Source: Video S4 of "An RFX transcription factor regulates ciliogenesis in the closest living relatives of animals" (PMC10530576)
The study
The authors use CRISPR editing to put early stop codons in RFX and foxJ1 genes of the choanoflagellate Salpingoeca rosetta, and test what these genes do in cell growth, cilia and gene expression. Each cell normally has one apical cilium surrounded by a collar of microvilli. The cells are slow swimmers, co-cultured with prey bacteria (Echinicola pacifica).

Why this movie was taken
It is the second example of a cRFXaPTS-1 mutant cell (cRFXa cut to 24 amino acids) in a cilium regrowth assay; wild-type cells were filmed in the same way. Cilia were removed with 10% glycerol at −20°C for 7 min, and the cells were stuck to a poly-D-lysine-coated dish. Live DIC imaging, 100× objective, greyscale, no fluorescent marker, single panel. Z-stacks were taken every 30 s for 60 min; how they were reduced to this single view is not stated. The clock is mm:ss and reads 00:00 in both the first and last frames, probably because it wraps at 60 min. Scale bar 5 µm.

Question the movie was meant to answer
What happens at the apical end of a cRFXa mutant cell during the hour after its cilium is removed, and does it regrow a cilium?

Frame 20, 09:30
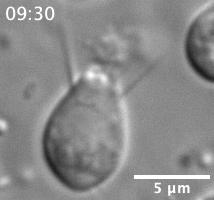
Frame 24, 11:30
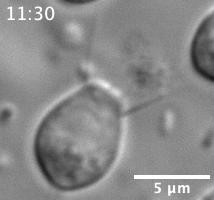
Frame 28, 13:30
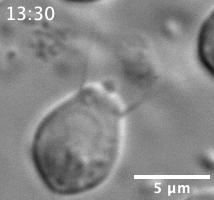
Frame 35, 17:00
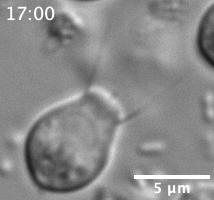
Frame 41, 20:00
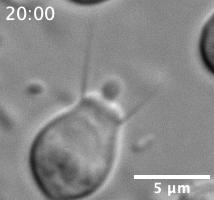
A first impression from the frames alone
A straight shaft collapses into a rod, wedge or lump within about two minutes. Seen: at 08:30 the shaft is a leaning, thickened rod. At 19:30-20:30 a stub becomes a round body about 1.2 µm wide that flattens onto the membrane. At 32:30 there is a wedge against a collar line, and by the last frame a shaft of about 3 µm has gone after passing through a wedge and a lump. Known: Naegleria can fold flagella onto the cell and fuse them with the cell membrane, and tip disassembly is usually slower. Inference: the whole shaft may buckle, curl within its membrane or be drawn in, pointing to weak axoneme stiffness or anchoring rather than failed initiation. Landing bacteria, a fan of microvilli coming into focus or tilt could mimic single events.

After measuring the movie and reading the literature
Regrowing cilia ball up and are swallowed
In this choanoflagellate mutant a regrowing cilium repeatedly thickens into a rod, wedge or ball and disappears at the cell tip within about one to three minutes, which is the 'ciliary collapse and resorption' that the source paper itself describes, draws and counts.

What cannot be tested comes first: these movies have no membrane or tubulin marker, 30 s spacing and one displayed plane, so weak axoneme stiffness, poor anchoring, curling within the membrane and membrane fusion remain untested. With two cells per genotype, the genotype difference cannot be tested here either.

What is seen is clear. After its cilium is removed, this cRFXa mutant cell keeps growing a thin stub or shaft that becomes short and thick, then a wedge or lump, and then is gone. Three of the four events the first reader listed hold up. In the best, an oblique stub at frame 39 is a 1.12 x 0.57 um rod at frame 40 and a 1.04 x 0.97 um round body at 41; it flattens and is gone by 44. The last shaft, about 3.5 um at frame 115, is a wedge at 118, a lump at 119 and absent at 121. The wedge at frames 65-66 coincides with a tilt of the cell and is not secure. I add one tilt-affected event (88-93) and one doubtful one (27-28), where a bacterium is possible.

The behaviour repeats in 2 of 3 other movies. The second mutant, S3, shows about eight events by eye in a nearly bacteria-free field, which argues against bacteria as the general cause; my automatic counter flagged only five of them cleanly. Wild-type S2 shows one event near frames 64-70 and then regrows. Wild-type S1 shows none in frames 1-36 and cannot be scored later. So collapse is not exclusive to the mutant.

The paper already reports this as a main result: nascent cilia 'collapsed and were resorbed into the cell', 6.24 against 1.00 events per cell per hour, with a cartoon (Fig 2D), stills of the round lump (Fig 2F), counts (Fig 2G) and a typical resorption time of one minute. The finding is real and already in print.

One hint remains. Of five events with a shaft longer than about 2 um, two clearly show a thick base with a thin strand beyond it (S3 84-85, S2 64-67), two weakly and one not at all. That would fit folding near the base, but the strand persists at S3 86-88 and may be a microvillus. Related routes are known: Naegleria flagella fold onto the cell and fuse, axonemes roll up in a membrane vesicle in Allomyces and Siphonaria, and S. rosetta retracts mature flagella under confinement.

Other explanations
1. Bacteria landing: about 0.03 as a general cause. Against: eight same-site events in S3, whose field is nearly free of bacteria. May explain frame 24 and the doubtful 27-28, and complicates S2 frames 68-69.
2. Tilt or focus change: about 0.03 as a general cause, but about 0.3 for main events C and D (frames 64-67 and 91-93), where the cell tilts. Against as a general cause: the frame-41 lump is wider and darker than the shaft (0.78 against 0.32-0.39 um; depth 41 against 16-22 grey levels). Part of the extra width may be defocus. The displayed plane or projection is not stated.
3. Fused microvilli or a collar fan: about 0.01 overall; may contribute to the wedge at 65-66.
4. Smooth tip disassembly: about 0.03. Against: shafts thicken as they shorten (main 17-19, 39-41, 117-119). It cannot be excluded for very short stubs.
5. Detachment or shedding: about 0.02. No free shaft is seen leaving and lumps flatten onto the apex (main 42-43), but a loss between 30 s frames could be missed.
Rivals 1-5 are alternatives to the general claim and need not sum exactly with it.

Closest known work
PMC10530576 (the source, opened in passages) is nearest: same event, same movies, same round lump, similar speed, counted. Left over: only a hint about which end collapses first.
PMC11772885 (Naegleria, opened in passages): flagella fold onto the cell and fuse within milliseconds, usually with a small bulge; its introduction lists a mode in which the flagellar membrane forms a vesicle, the axoneme rolls up in it and it fuses (Allomyces, Siphonaria). Same: whole-shaft internalisation through a lump. Differs: mature flagella, other lineages, axonemes followed directly.
PMC7895527 (S. rosetta amoeboid switch, opened in passages): confined cells retract flagella within minutes and regrow them at the same place. Same species; different trigger and mature flagella.
PMC6699714 (abstract only): mammalian cilia shed outward.
PMC7944584 (chytrids) could not be opened; known only as cited in PMC11772885.

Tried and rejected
Automatic dark-pixel count in S3: found 5 of 8 early and middle events cleanly, missed two, fired on the intact shaft from about frame 67, and its drift tracking jumped early; not used for counting. Thresholded areas failed where the noise reference or box was contaminated (main 39, 42, 43) and missed faint S3 lumps (10, 17, 40); only clean frames are quoted. Two shaft widths came out lower than the rest (0.15 um stub at main 8, 0.21 um at S3 73), so widths carry roughly 0.1 um uncertainty. An automatic count in S1 and S2 was not attempted because bacteria cover the collar. The base-first check was mixed: 2 clear, 2 weak, 1 absent. The idea that the lump gains volume was dropped.

